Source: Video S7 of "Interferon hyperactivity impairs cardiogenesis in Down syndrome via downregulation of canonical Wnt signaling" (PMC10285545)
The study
The authors turn human induced pluripotent stem cells (iPSCs), from people with Down syndrome and congenital heart defects or from healthy donors, into cardiac cells, and test what interferon and Wnt signalling do in this process. They also use a mouse model.

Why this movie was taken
It shows a culture of Down syndrome line D7 (trisomy 21) on day 13 of monolayer cardiac differentiation, given 10 µM CHIR99021 from day 0 to day 1. CHIR99021 is a GSK-3 inhibitor that activates Wnt signalling; the standard dose is 6 µM. Single greyscale panel, apparently transmitted light, with no fluorescent marker. The black corner brackets, central cross and numbers 3.3, 4 and 5 are a fixed overlay, not sample; the paper does not explain them. No clock or scale bar; frame interval not stated.

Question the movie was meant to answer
Does the culture move by itself on day 13, and if so where, how often and how strongly?

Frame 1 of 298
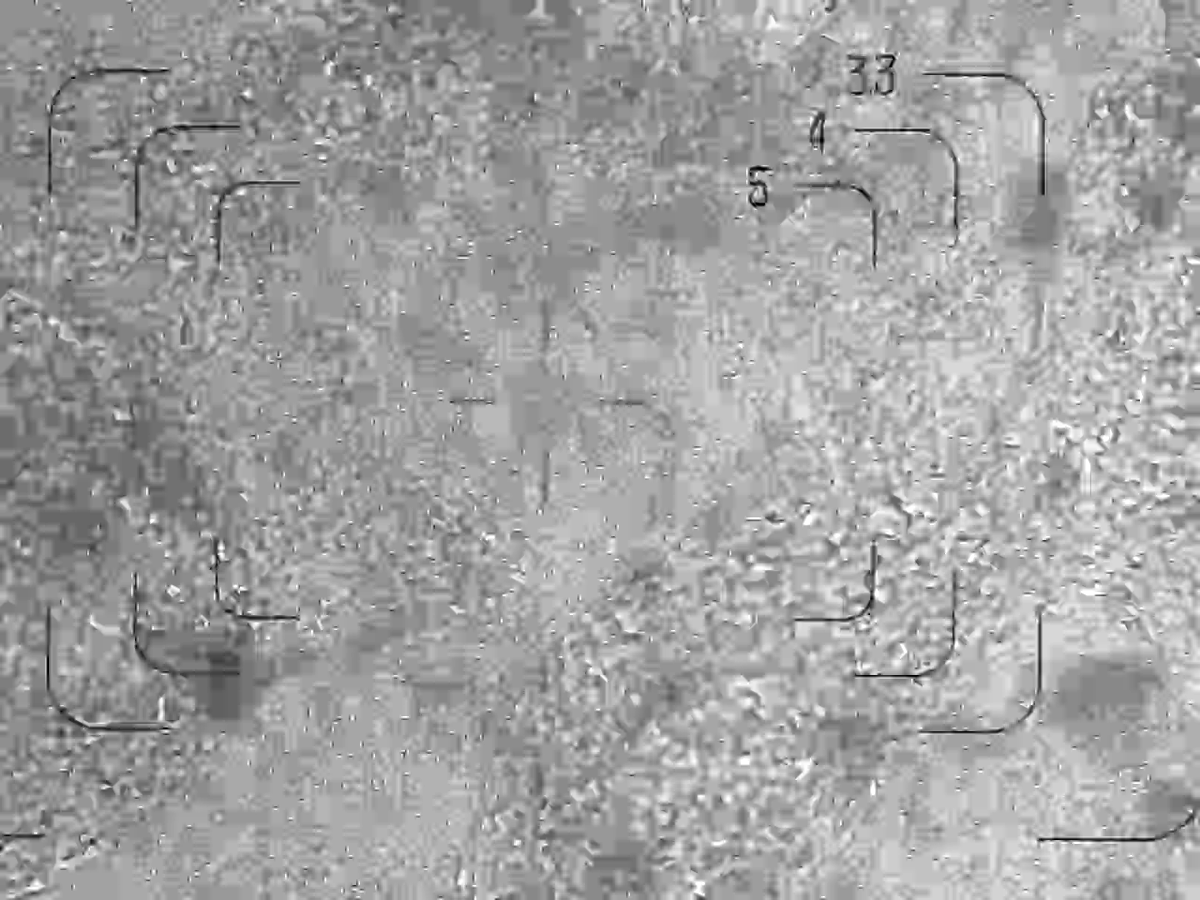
This is a day-13 sheet derived from trisomy 21 iPSCs, filmed to learn whether it has become heart muscle that beats unaided. On day 0, CHIR99021 blocked GSK-3, which stabilises β-catenin and pushes pluripotent cells toward mesoderm; in standard protocols, Wnt is then inhibited so that mesoderm becomes cardiac. Chromosome 21 carries four interferon-receptor genes [PMC7761327], so an extra copy can heighten interferon signalling. The above-standard 10 µM dose probably tests whether a stronger Wnt push compensates for weak Wnt activation in these cells.

In other iPSC cultures, beating usually starts around days 8 to 12. Immature cardiomyocytes depolarise spontaneously, calcium entry triggers further release from internal stores, sarcomeres shorten, and gap junctions spread the excitation, so coupled cells twitch together while non-muscle neighbours are merely pulled.

Here the cells form a dense, apparently continuous layer. Its relief is uneven: coarse and refractile in a broad ridge, in the tissue beyond it and on the opposite flank, but smoother at the centre between them. Blurred dark patches could be thicker, out-of-focus mounds or material above the sheet. Compression may erase fine texture, so smooth areas need not lack cells. Nothing here identifies cardiomyocytes, and one frame cannot show contraction; rhythmic, reversible displacement of the sheet against the fixed overlay would.

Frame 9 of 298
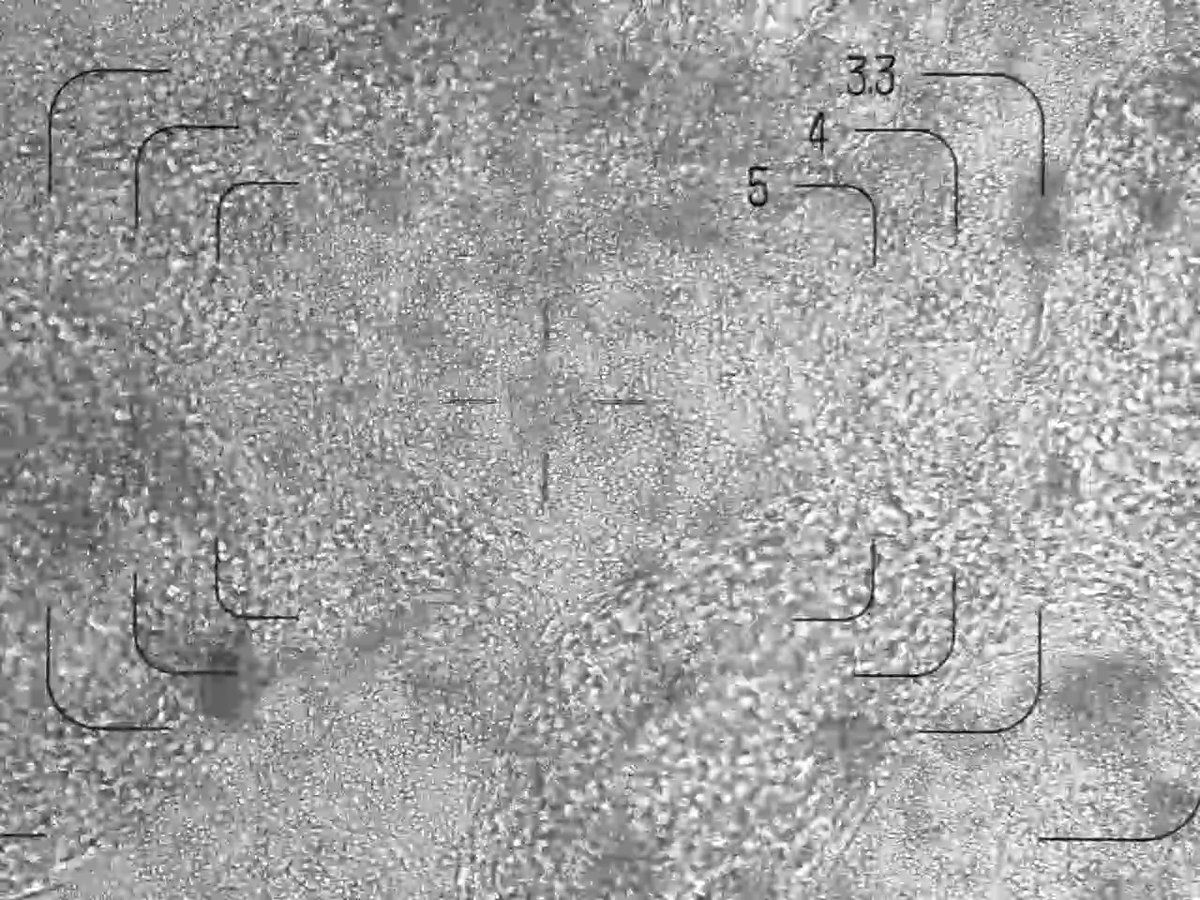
The sheet shows no contraction yet: the dark patches and the border of the coarse band hold their places against the fixed overlay, with no pull and recoil. That does not make it non-muscle. Immature cardiomyocytes rest between action potentials while pacemaker currents slowly depolarise them, and in other iPSC cultures that pause often lasts about a second. If these frames were taken at video rate, the interval covers only a fraction of one cycle.

The gain in detail comes from the video compression sharpening, not from the cells changing. It does show that the smooth areas are packed with fine, cobblestone-like cells, supporting a continuous layer. The coarse band is probably thicker, with cells piled up or rounded. Near one dark patch, fine curved strands sweep along the edge of the smoother area, possibly aligned cells or matrix under tension. Such strands could transmit pull from a beating region, but they do not identify cardiomyocytes.

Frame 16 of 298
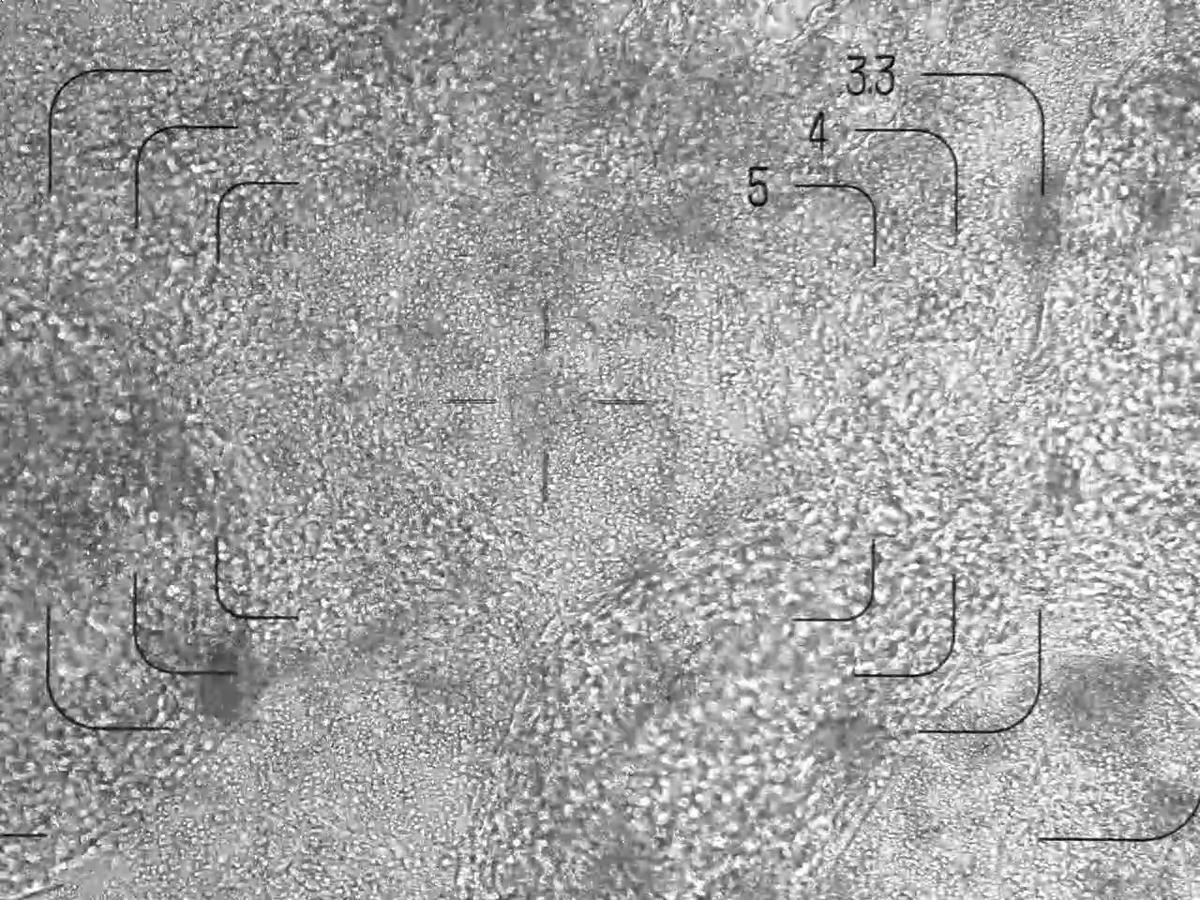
The sheet stays mechanically quiet: the dark patches, the margins of the coarse band and the curved strands keep their positions against the overlay, with no twitch or relaxation. Either no contractile cells here have fired yet, or any shortening is too small to move their neighbours. The pause is still too short to tell a resting interval from a culture that does not beat.

Better-resolved texture, again from compression, shows that strands also flank the coarse band on both sides rather than lying only beside the dark patch. This strengthens the idea that the band is a raised ridge of crowded cells, bordered by elongated cells or matrix drawn into line by steady tension. Actomyosin in non-muscle cells can generate such tension, so the alignment alone does not indicate heart muscle. In other cardiac monolayers, cardiomyocytes often gather into thick ridges, making this band a plausible, unproven place for beating to appear.

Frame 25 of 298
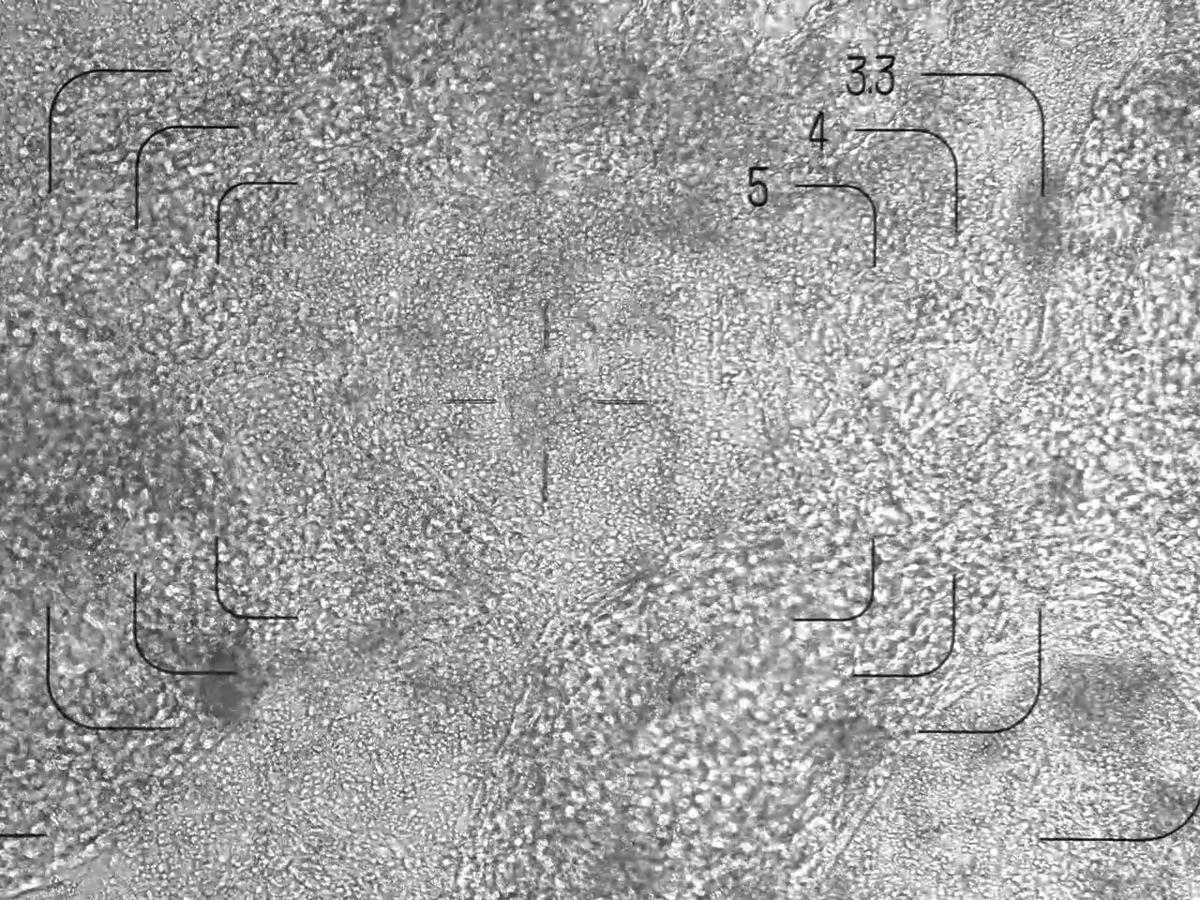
The sheet begins to contract at the very end of this interval. Through most of it the tissue rests, and only the grain flickers as compression updates. Then, in the last frame step, the coarse tissue on both sides of the smooth centre shifts together against the fixed overlay, while the thin cobblestone centre stays put. This is the first sign that cardiomyocytes are present and firing unaided.

The shift starts in the ridge, beyond it and on the opposite flank within a single frame. Passive tissue dragged from one place should follow with a delay, so the separate regions are probably excited almost together, with gap junctions carrying the action potential across the layer faster than the frames can resolve. In other iPSC-derived heart sheets, excitation spreads from one region, yet contraction starts at several sites [PMC7511828]; that would fit here. Calcium entry and release from stores would then shorten sarcomeres wherever muscle is dense. One outward step is not yet a beat: it must reverse, and then repeat.

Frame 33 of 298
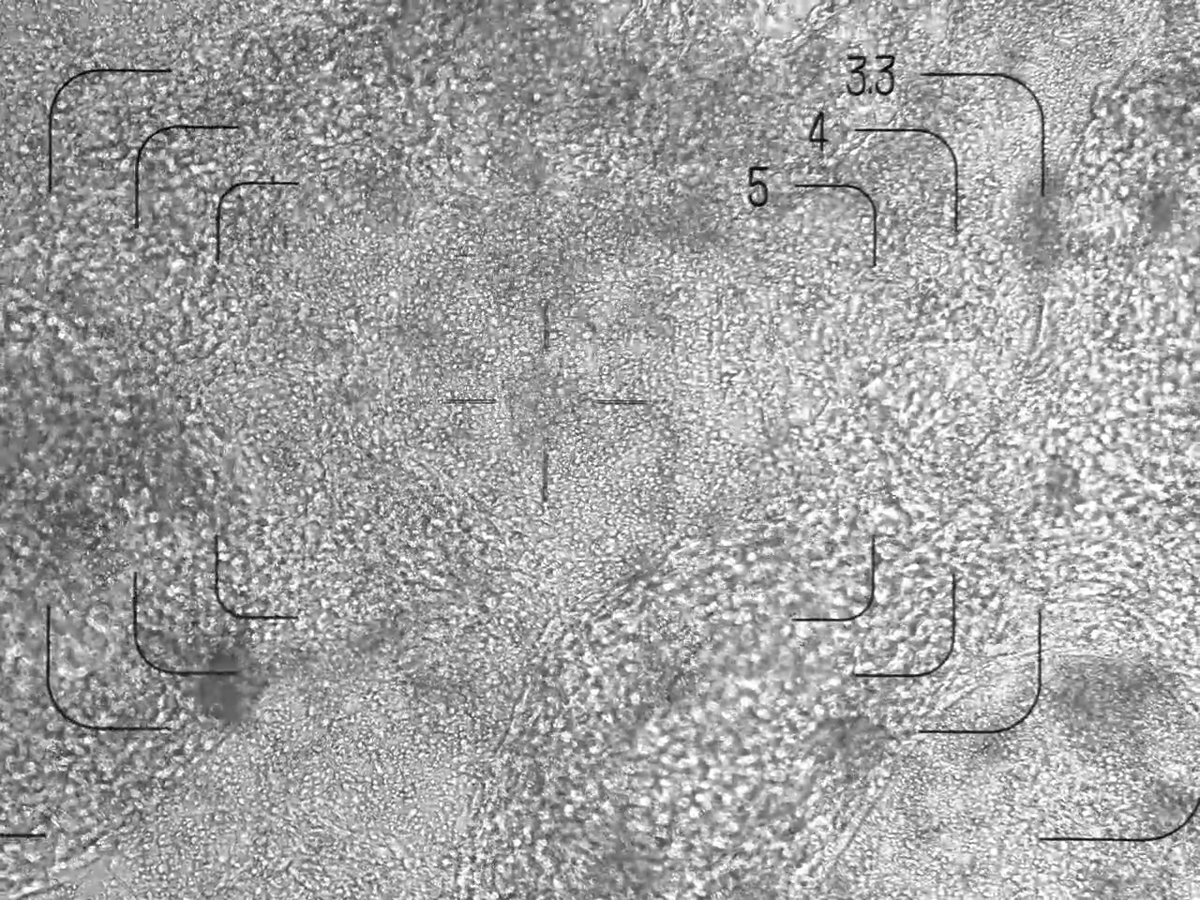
The sheet completes a full beat, pulling inward and then recoiling. The coarse tissue keeps moving until about three frames after onset, is nearly back at rest by the end of this interval, and regains its earlier arrangement. This shared pull and return marks contracting muscle, which flicker or compression repair would not produce.

Direction supports this. On the flank opposite the ridge, tissue from above and below converges on the dark middle, as expected where cells shorten. On the ridge side, the coarse tissue moves as a body toward the strands bordering the next smooth area and stretches the margin it leaves at the centre. About half the field moves, typically by 0.3 to 0.65% of its width, while the thin cobblestone centre barely moves.

Cardiomyocytes probably fill the coarse tissue, with the smooth areas better anchored or non-muscle. At video rate the pull takes roughly a tenth of a second; relaxation would follow as SERCA and sodium-calcium exchange clear the calcium.

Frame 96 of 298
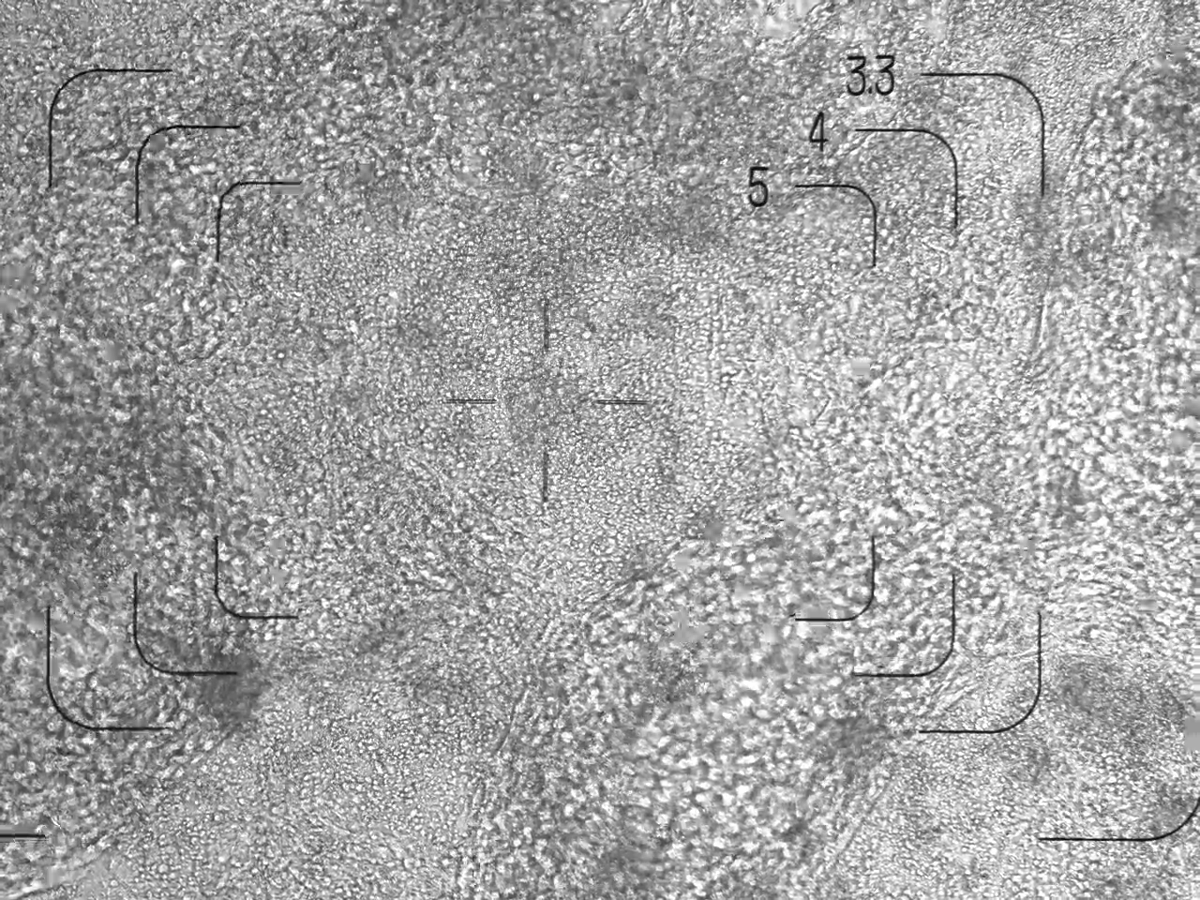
The sheet now beats repeatedly. Two further contractions begin near frames 57 and 89, each peaking three to four frames later and recoiling, so with the beat just before this interval they stand about 32 frames apart. A spacing this even points to spontaneous pacemaking, in which immature cardiomyocytes drift slowly to threshold, fire and rest; nothing in the record suggests stimulation from outside. At video rate this is close to one beat per second.

Each beat moves the same tissue, the ridge, the tissue beyond it and the opposite flank, by the same amount and in the same direction. The thin cobblestone centre again stays almost still. The muscle areas therefore fire as one coupled unit rather than as independent patches. By the last frame the tissue has almost relaxed, and the remaining smears are compression lagging behind the movement.

The small dark spot and a broader shadow near the strands drift slowly while the sheet keeps its place. They probably lie above it, so they are poor markers of contraction.

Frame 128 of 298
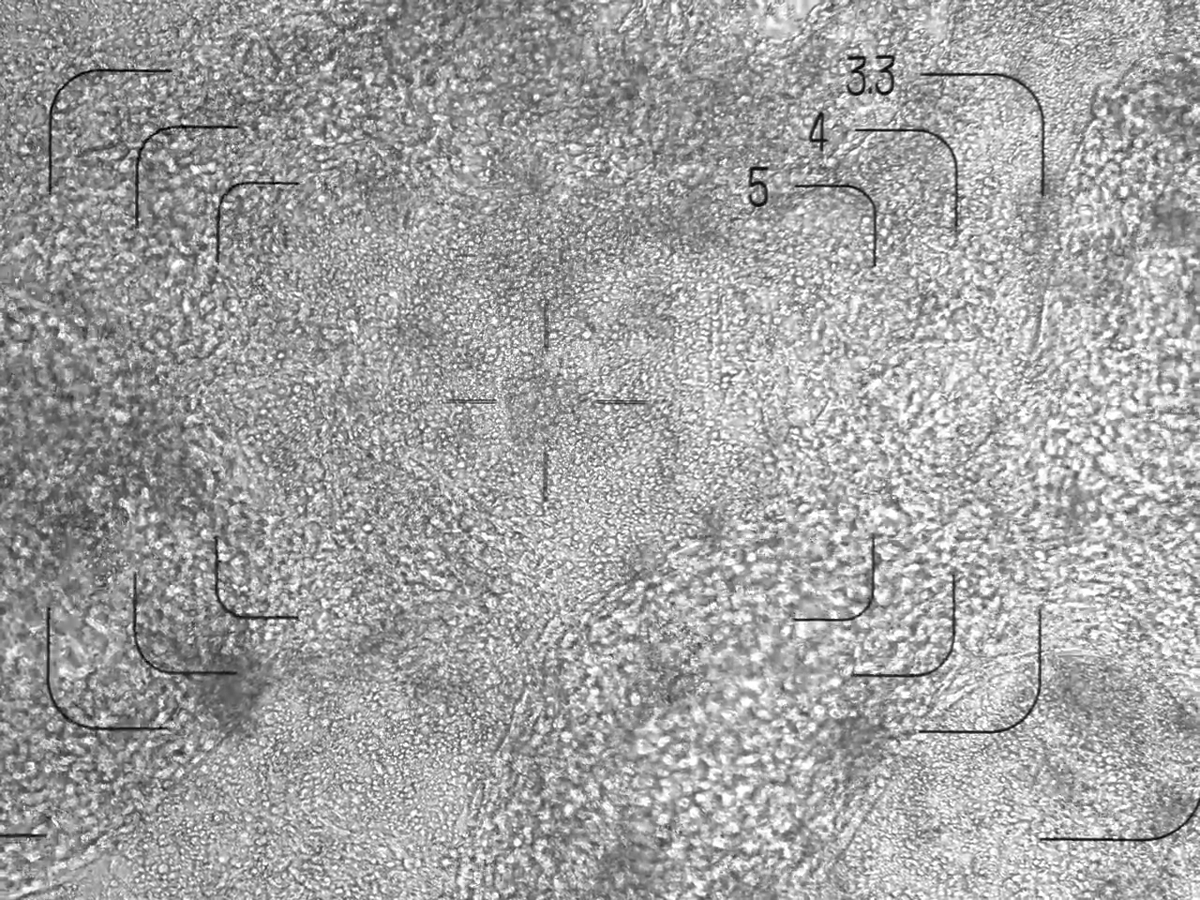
The sheet rests for some two dozen frames and then beats again, starting near frame 121, peaking about three frames later and almost relaxed by the end of this interval. The spacing from the previous beat is once more about 32 frames, so the pacemaking cells are holding a steady rate.

The pattern of movement repeats almost exactly: tissue on the flank opposite the ridge converges on its dark middle, and the coarse tissue on the ridge side moves toward its bordering strands. This constancy suggests that the same cells contract each time and that the spread of excitation is reliable. Relaxation is less uniform. The opposite flank lets go first, and the ridge holds its shortening about one frame longer. Slower calcium clearance, longer action potentials or a heavier load on the thick ridge could each explain that.

Between beats the ridge, strands and cobblestone areas return to their places, so the force reshapes the sheet only briefly and leaves no tear or lasting stretch.

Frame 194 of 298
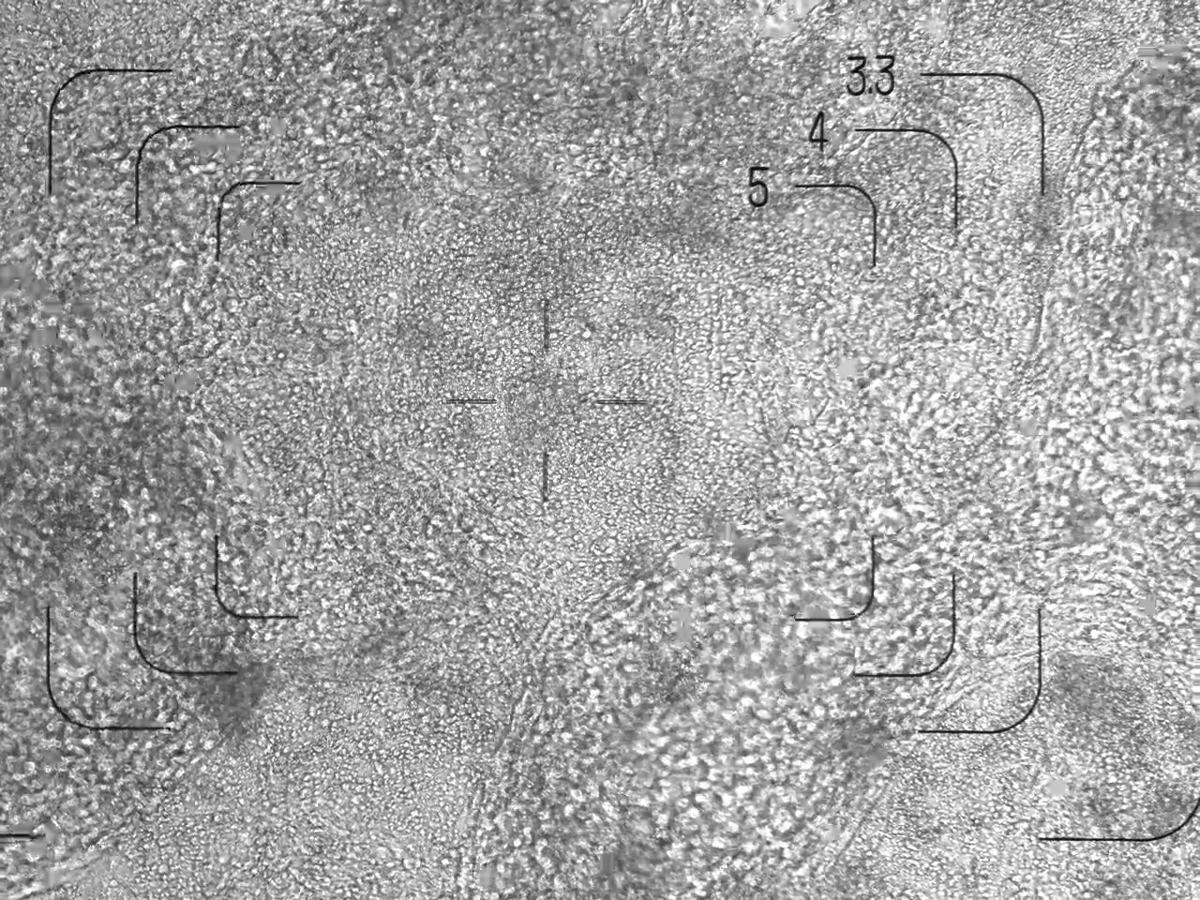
The sheet beats twice more, beginning near frames 152 and 184, and has relaxed before this interval ends. The spacing stays at 31 to 32 frames, and each contraction reaches the same displacement as those before. A steady amplitude suggests that calcium stores refill fully between beats, with no sign of fatigue, alternation or failed conduction.

The coarse tissue does the moving: the ridge and the tissue beyond it on one side, and the opposite flank on the other. The flank opposite the ridge reaches half its pull slightly before the far edge beyond the ridge, by less than one frame in each beat. That small, repeatable lead could mean excitation arrives there first, but sites beside the ridge move as early as that flank, so contraction probably starts at several places almost together.

The thin centre barely moves although active tissue lies on both sides. It is probably stiffer, better attached or poor in muscle. The smears left after each beat are compression catching up with the motion, not further twitches.

